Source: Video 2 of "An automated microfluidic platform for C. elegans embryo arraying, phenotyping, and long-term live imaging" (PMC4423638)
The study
The authors build a transparent PDMS-on-glass chip in which C. elegans worms are cultured and their embryos are collected and imaged. Liquid is driven by external syringe pumps; there are no moving parts on the chip.

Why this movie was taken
It documents the first operating step, injection of a worm suspension of mixed ages (larvae and adults) in M9 buffer into the worm culture chamber. The text gives a flow rate of 500 nL/s for this step, from an inlet on one side to an open outlet on the opposite side. The chamber is the large square; sets of microfluidic channels border it. In the paper's drawing the worm injection channels are at the top and the outlet channels ("worm synchronization filter") at the bottom; the movie probably has the same orientation, but this is not stated. No fluorescent marker is mentioned for this step; the images appear to be transmitted light. The strain is not stated. Single panel. Printed clock from 0.0 to 28.4 s; scale bar 200 µm.

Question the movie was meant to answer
What happens to worms of different sizes after they enter the chamber under flow, and where do they end up?

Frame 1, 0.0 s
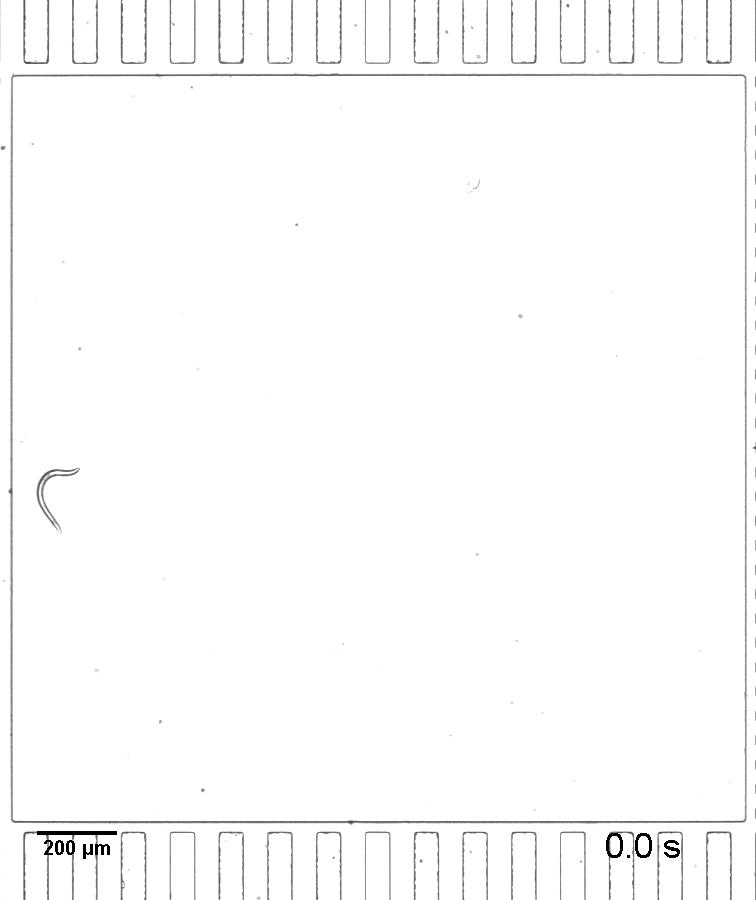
The system is a mixed-age population of *C. elegans* about to be carried by flowing M9 into a culture chamber roughly 1.8 mm across. Each worm is a pressurised, flexible tube. Its body-wall muscles work against the internal fluid and the elastic cuticle, with motor neurons contracting one side while relaxing the other. In liquid, this normally produces rapid swimming as alternating C-shaped bends. Growth through four larval stages takes a worm from about 250 µm long and 15 µm thick at hatching to about 1 mm long and several times thicker as an adult, so the barrier channels could sort ages by body thickness and flexibility. The experiment asks whether flow sweeps every stage along passively, and which animals the outlet channels hold back or let through.

At the start the chamber is almost unoccupied. One slender worm lies near a side wall, about 250 µm along its curve, which fits an L1 larva; it was probably left from an earlier loading or has arrived ahead of the rest. Its strong bend matches a swimming posture, but one frame cannot separate active bending from bending by flow. No adults are present, and neither flow direction nor channel selectivity can be judged yet.

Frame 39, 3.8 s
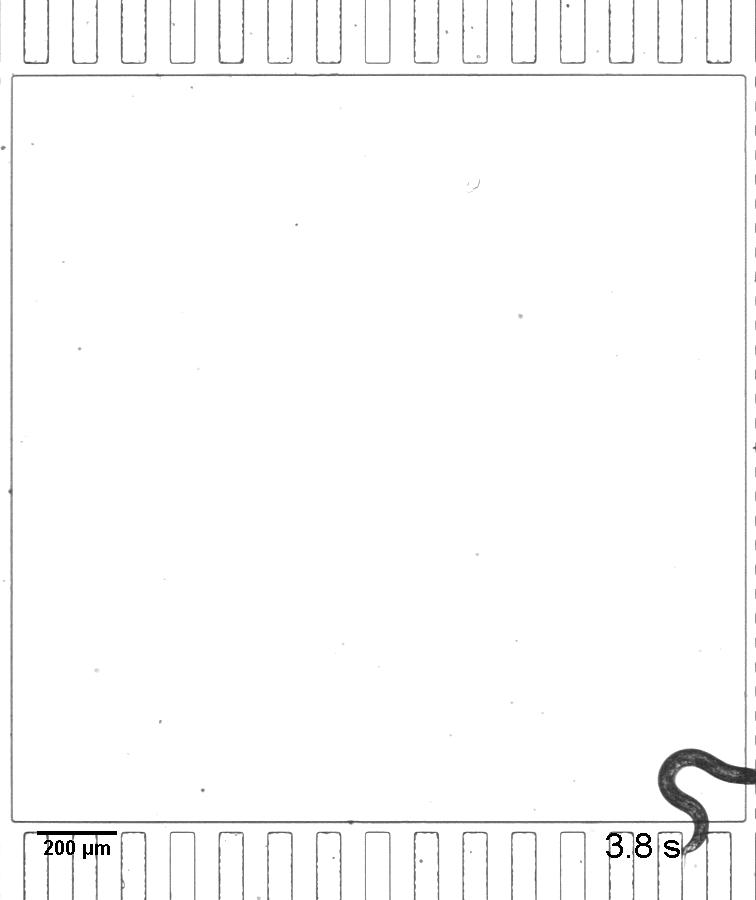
The M9 flow sweeps young larvae across faster than they can swim, from the scale-bar row to the opposite row, which is therefore probably the outlet and opposite to the presumed orientation. The first L1 and a second one reach the far row by 0.3 s and are gone by 0.5 s, moving about 5–8 mm/s, so the first was in transit rather than left over. Two more L1s cross between 3.1 and 3.7 s.

Larger worms, darkened by gut granules and thicker tissue, follow the same path. At 1.1 s a worm 0.82 mm long and 40 µm thick, late L4 or young adult, enters tail first, reaches the far corner in about 0.5 s, lies bent at the mouths, then passes out of view by 2.2 s. A worm about 0.48 mm long and 25 µm thick (L2–L3) folds in the entry corner at 2.4–2.6 s, then crosses and is gone by 3.3 s. From 3.0 s a worm about 43 µm thick pushes in and is thrown into an S by 3.8 s, half out of its gap. The gaps are about 60 µm wide, so a straight body fits where a bent one jams. Muscle contraction, drag or both could cause the bending.

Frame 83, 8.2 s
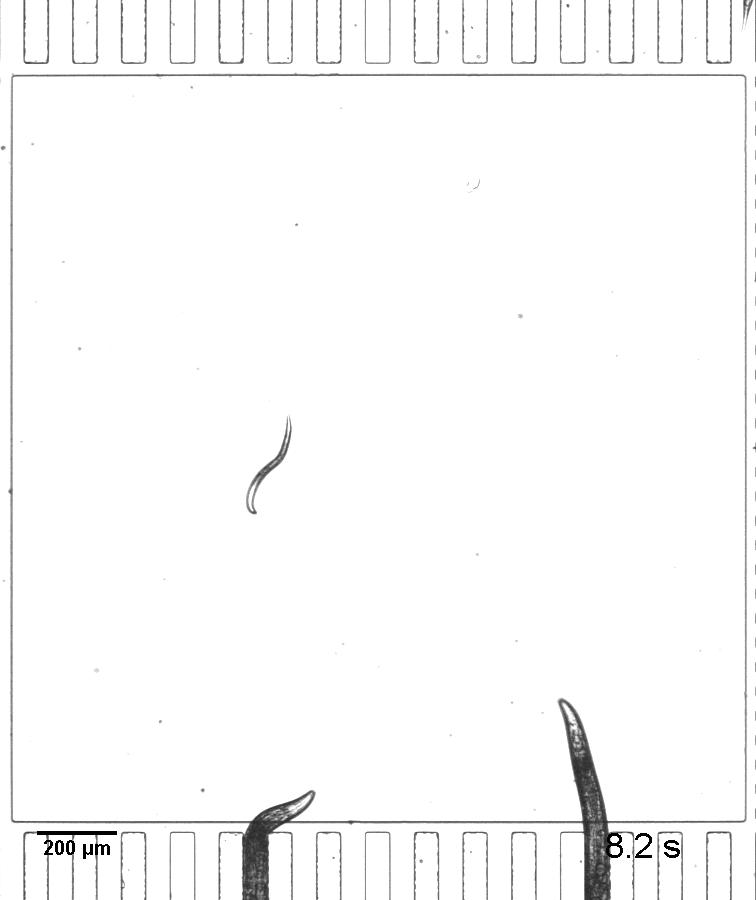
The far row delays larger worms far longer than larvae, while M9 keeps delivering animals from the row by the scale bar. The S-bent worm, about 0.85 mm long and 43 µm thick, comes free tail first at 4.1 s and is about 1.5 mm farther across by 4.5 s, far faster than swimming. A slimmer worm, about 0.64 mm by 32 µm, follows along the other side.

From 4.8 s both lie bent across the far channel mouths, where sideways drape and bending stiffness probably resist entry. The slimmer one leaves by 7.3 s; the other folds into the corner gap and is almost out of view by 8.2 s, so this row delays worms of this size for about 2.5–3.5 s rather than retaining them. L1s cross and vanish within about 0.4 s.

Two thicker adults now fill entry gaps. Their blunt, pale tips fit the head and pharynx ahead of the granule-dark gut, so they arrive head first. One tip has been inching forward since about 6 s, as expected for a body nearly as wide as its gap.

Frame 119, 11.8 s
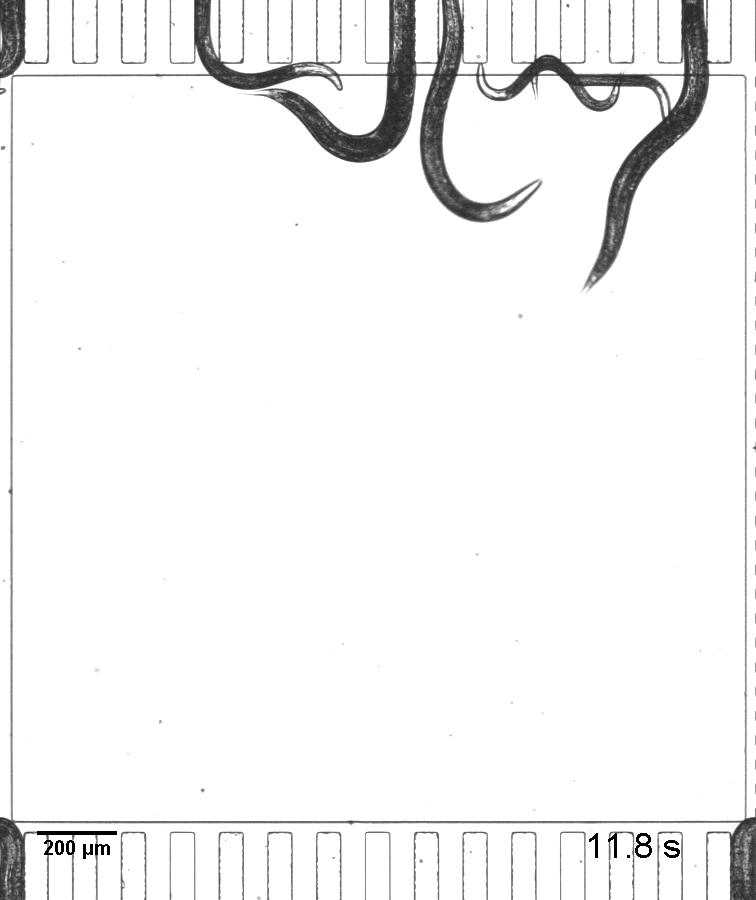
The thickest adults are caught at the far row without being able to leave it quickly, and threading into a gap already proves reversible. Two adults, 60 and 66 µm thick against gaps of about 60 µm, cross head first by 8.8 s and thread in by 8.9–9.2 s. The first shows its pale head at the mouth again at 9.4 and 10.3 s; the second slips back by 10.7 s and, after re-entering, again at 10.9–11.1 s. Yet another thick adult threads head first by 9.7 s and is gone by 10.3 s, so thickness alone does not decide.

Posture matters too. Worms only about 30 µm thick, draped sideways over several mouths, stay about a second although they are half as wide as a gap. In mesh filters, worms narrower than the openings are also retained, perhaps because they land parallel to the mesh, while some wider ones pass (PMC9910635).

At 11.2 s an adult is folded into a U; by 11.8 s probably the same worm is drawn in, its pointed tail trailing. Others sit tail first, and two free heads swing to the opposite side within 0.6 s, suggesting active bending, though eddies could contribute. Dark bodies in three corner gaps look unchanged from 10.6 s, so lodging there is possible.

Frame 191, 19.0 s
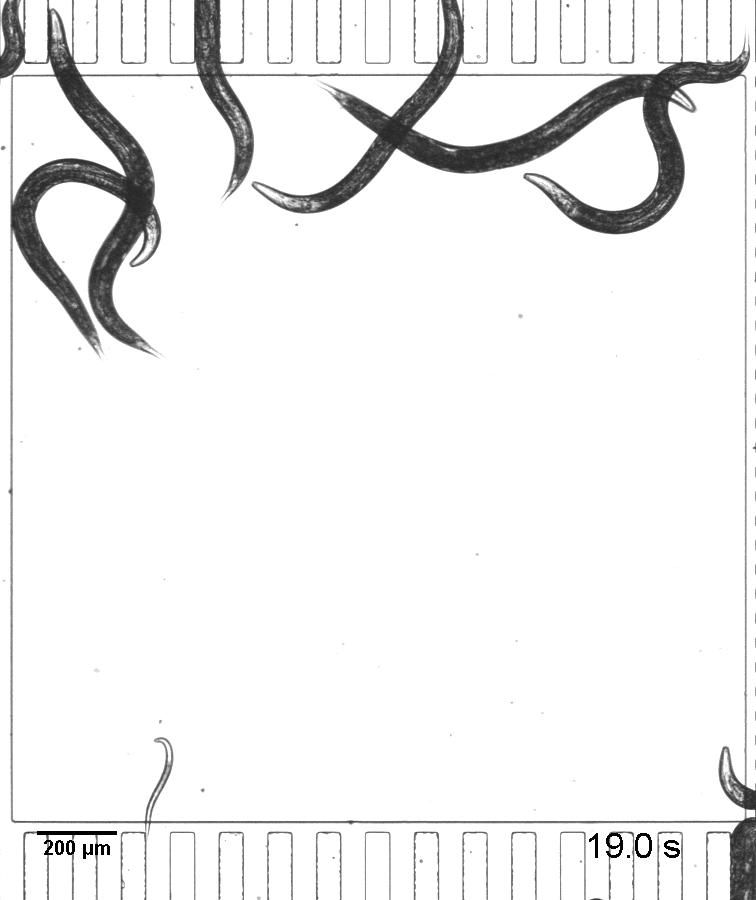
The adults are now arriving at the far row faster than they clear it, so the delay there has become a crowd. That row holds about three worms at 16.6 s and about six by 17.8 and 19.0 s, while the middle of the chamber stays mostly empty.

A thick adult, about 1.2 mm by 65–70 µm, shows how the crowd builds. Already threaded, it backs out at 12.4 s and then lies across the mouths or keeps only its head in a gap through 19.0 s. Another adult is anchored by its tail in a mid-row gap, its head free in the chamber, from 16.4 s. By contrast, an adult about 60 µm thick that arrives at 15.2 s threads head first and is out of view by 16.2 s, and slimmer worms also go. A straight approach therefore seems to matter when body and gap are almost equally wide.

Some worms leave a head free and others a tail, so neither end consistently leads, as expected for passive transport. One near-row corner body was only held up: its head emerges at 15.9 s and withdraws, and by 16.5 s that corner is empty. The other two corner bodies remain. At the near row an L1 and another worm's head now protrude.

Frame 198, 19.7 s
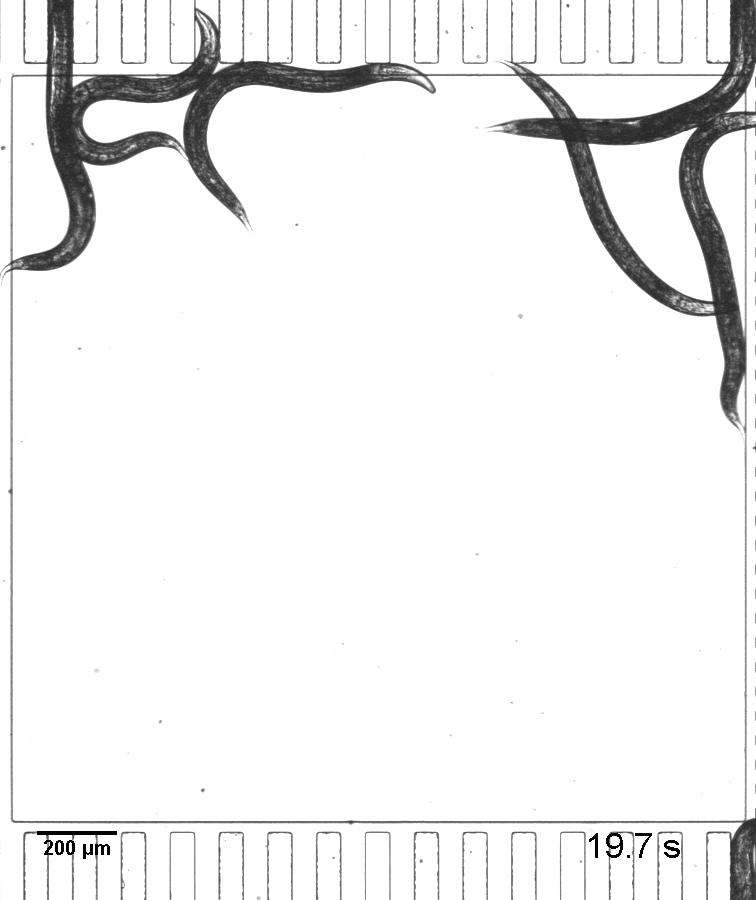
The M9 flow carries a young larva straight across the chamber while it only reshuffles the adults at the exit. The L1 at the near row is about 1 mm farther across within 0.1 s, if it is the same animal, and is gone 0.1 s later. Roughly 10 mm/s far exceeds swimming and again points from the near row to the far row.

The adult crowd remains at about six, but its members change places. The thick adult that lay across the mouths now has its front in the corner gap and its tail trailing in the chamber; the earlier reversals make its exit uncertain. A slimmer adult's free head sweeps sideways by about 1 mm; its tail, earlier in a gap, now appears at the mouth. Wriggling, or flow shifting between gaps as bodies plug them, could drive such exchanges.

The far-row corner body has disappeared, weakening the lodging idea; the near-row one stays. The head beside it has gone too. No worm was seen crossing the chamber from there, so it probably withdrew.

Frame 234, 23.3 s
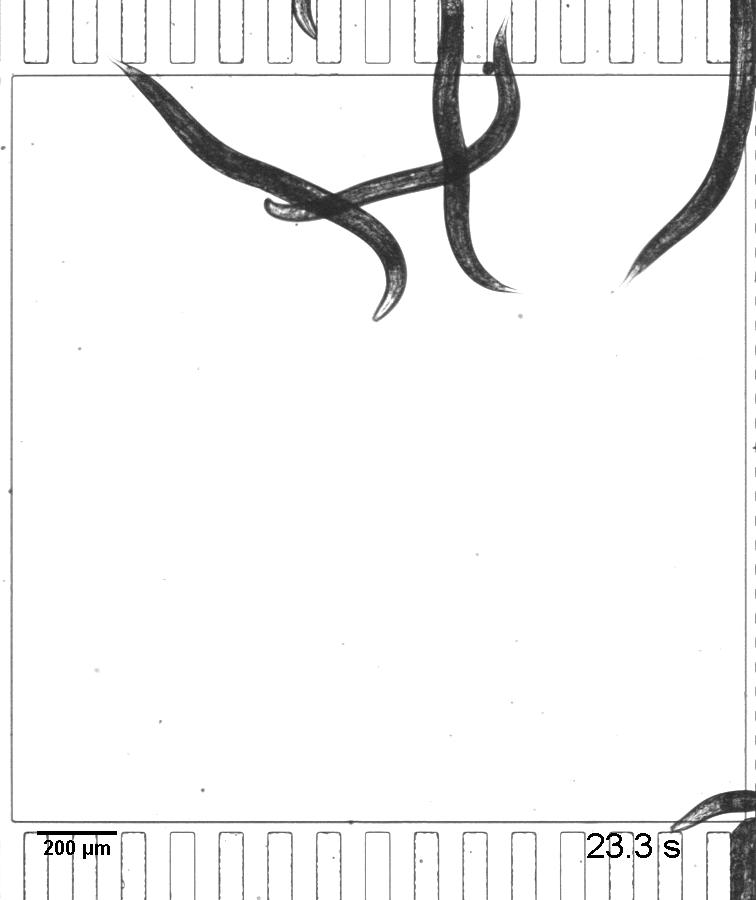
The far row is now keeping nearly all its adults while younger worms still get through. One adult trails only its tail from a gap at 20.3–20.6 s and is gone by 20.8 s. After that about five remain: at 23.3 s four are in the chamber and one more is inside a channel, its pale head pointing back toward the chamber, so it probably went in tail first. Capture keeps reversing. The corner adult shows its head again at 19.9 s, and an adult folded as a hairpin around a pillar, its two limbs in neighbouring gaps at 21.3–21.9 s, is no longer folded there at 22.0 s.

Delay scales with body size. An L1 in the open chamber at 20.3 s is gone 0.1 s later. A worm about 0.65 mm long and 38 µm thick (probably L3–L4) reaches the row by 21.5 s, hangs across the mouths, and is gone by 22.2 s.

By the near row's corner, a pale head reappears at about 20.5 s and alternately curls and extends through 23.3 s without being carried off. It may be the front of the dark, persistently held body beside it. Muscle-driven bending is likely, though pulsing flow could contribute.

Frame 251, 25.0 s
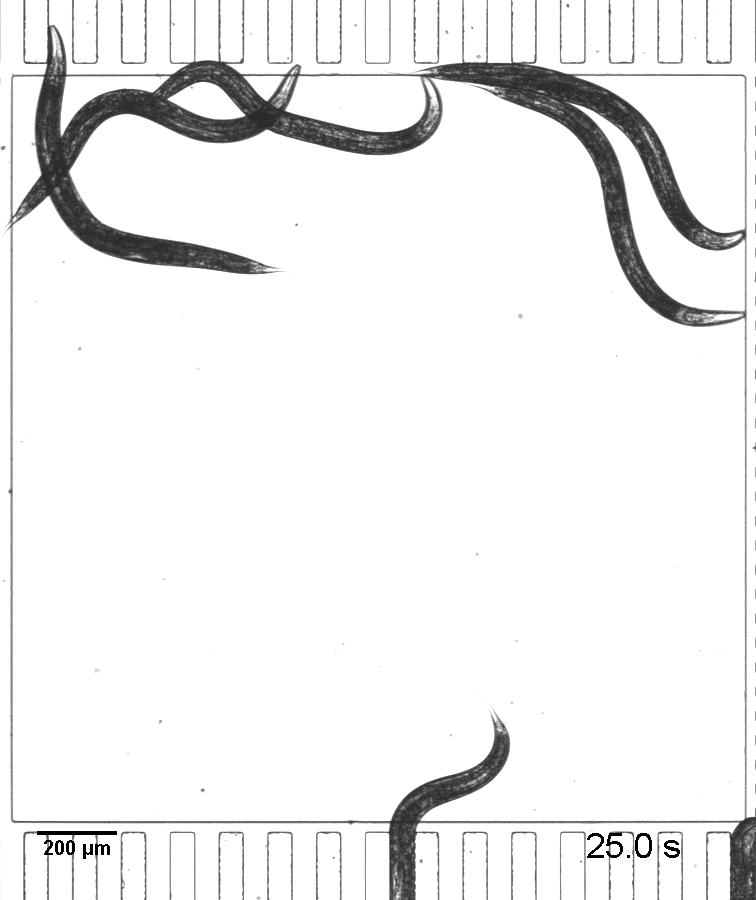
The far row retains its five adults through this interval, and even an animal that has gone out of view comes back. Four are in the chamber at 23.6 s; between 23.7 and 24.0 s a pointed tail slides out of a far-row channel and the whole worm follows, making five. Disappearing into a gap therefore does not prove that an adult has left. A full turn beyond the row, or slow backing under its own muscle, could bring it out.

The thick adult in the corner repeats the pattern. It is threaded from 23.3 to 24.8 s with its rear in the chamber, yet by 24.9 s its head is back at the mouth and its body lies along the row. By 25.0 s the five lie bent or crossed beside the mouths, only one with its head clearly inside a gap.

One adult keeps its tail at the mouths while its free head swings to the side wall between 24.3 and 24.7 s. Drag through partly plugged gaps and active bending could both contribute.

At the near row, an adult enters tail first, advancing roughly 1 mm/s. The curling corner head has gone by 23.7 s, so its showing was temporary; the dark body beside it remains.

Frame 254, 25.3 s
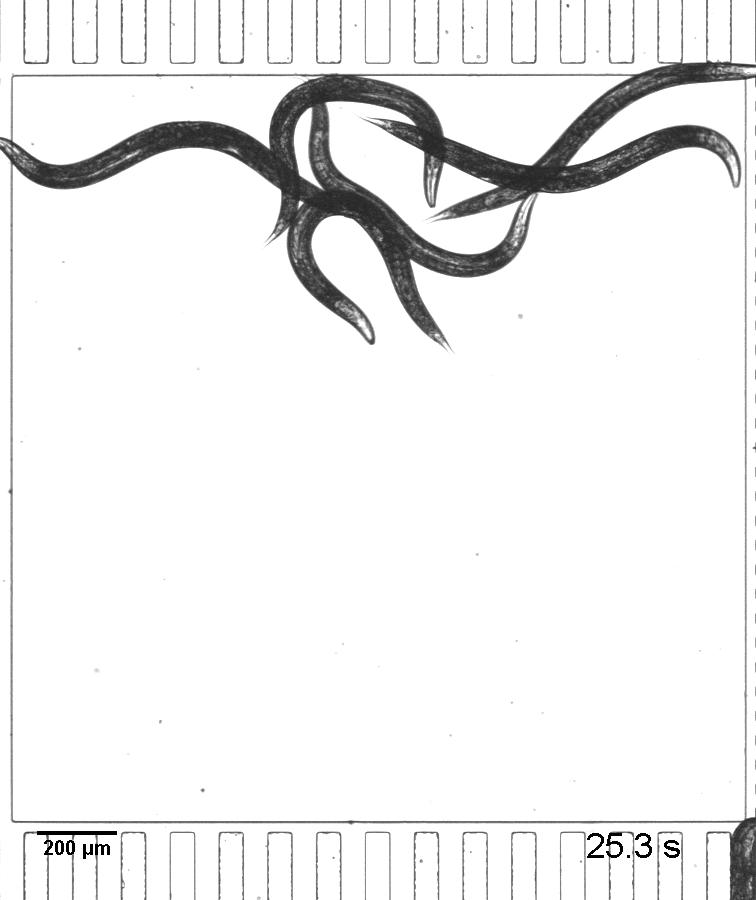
The M9 flow delivers another adult to the crowd tail first, while none of the waiting adults leaves. Once its body is clear of the near-row gap, the newcomer covers about 0.6 mm in 0.1 s, far faster than swimming. It advanced only about 1 mm/s while still threading through, so contact with the gap walls was probably slowing it. In transit it bends into an S and coils its pale head. Muscle contraction may contribute, but flow across an unrestrained body could also produce this.

The five waiting adults are still there, so about six now overlap. The one whose head was inside a gap at 25.0 s has apparently pulled it out by 25.2 s: a head in a gap does not ensure exit. By 25.3 s several bodies have shifted hundreds of micrometres back into the chamber, perhaps through wriggling, collision with the newcomer, or a brief change in flow. The near-row corner body remains.

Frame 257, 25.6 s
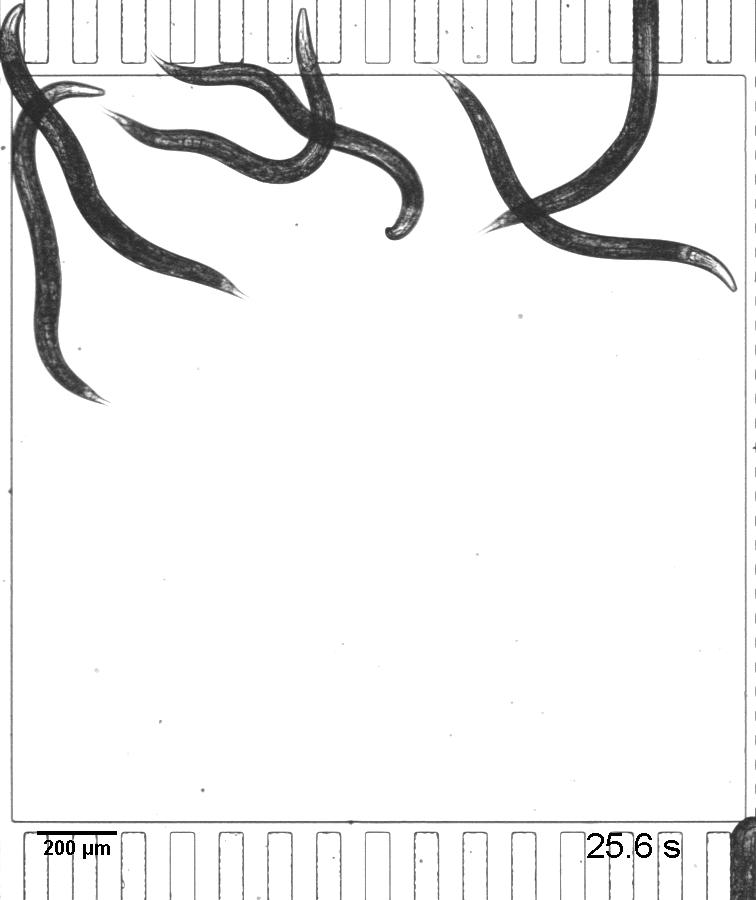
The six adults at the far row are untangling rather than leaving: by 25.6 s the knot has become three crossing pairs, with no adult clearly lost or added. M9 drag and worm contact probably do most of this. The bodies lie compressed against the row at 25.4–25.5 s, then several swing hundreds of micrometres back into the chamber within 0.1 s. A swimming stroke in liquid typically takes a few tenths of a second, so muscle alone is an unlikely cause; a pulse in flow or release of bent, overlapping bodies fits better.

Separation gives heads access to gaps. One adult's pale head is in a gap at 25.5 s, and by 25.6 s its thick body fills that gap while only the rear trails, so an adult-sized body can thread in quickly. Capture stays reversible: the corner adult, already threaded in at 25.5 s, has apparently slipped back until its head is visible. The near-row corner body has not moved.

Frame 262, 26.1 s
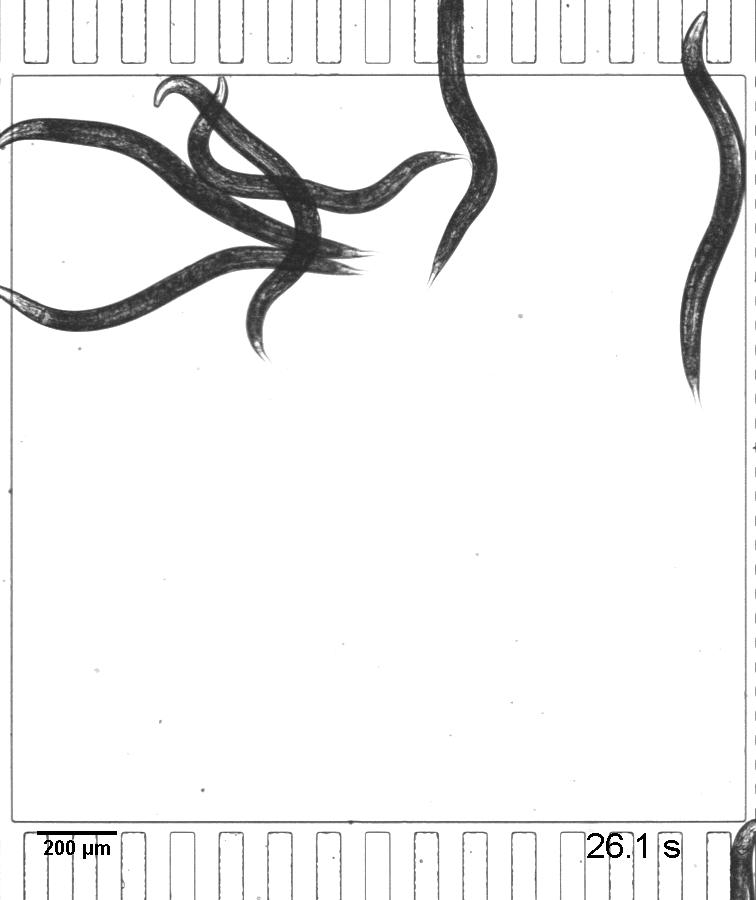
The adults at the far row trade places without visibly leaving: six remain at 26.1 s, and threading proves reversible again. The thick adult that filled a gap at 25.6 s shows its pale head there by 25.8 s, and by 25.9 s what is probably the same worm lies free in the chamber. By then a neighbour has threaded head first through another gap. A gap holds an adult body only weakly even when much of its length is inside, with drag, contact and wriggling all able to pull it out.

Another adult keeps its tail by a mouth while its head sweeps about 1 mm sideways between 25.6 and 25.8 s. Shifting flow as gaps plug and unplug probably drives much of this, though active bending could add to it. By 26.1 s two heads point to the side wall, away from the exits.

The near-row corner body now changes outline, so it is held there rather than permanently wedged.

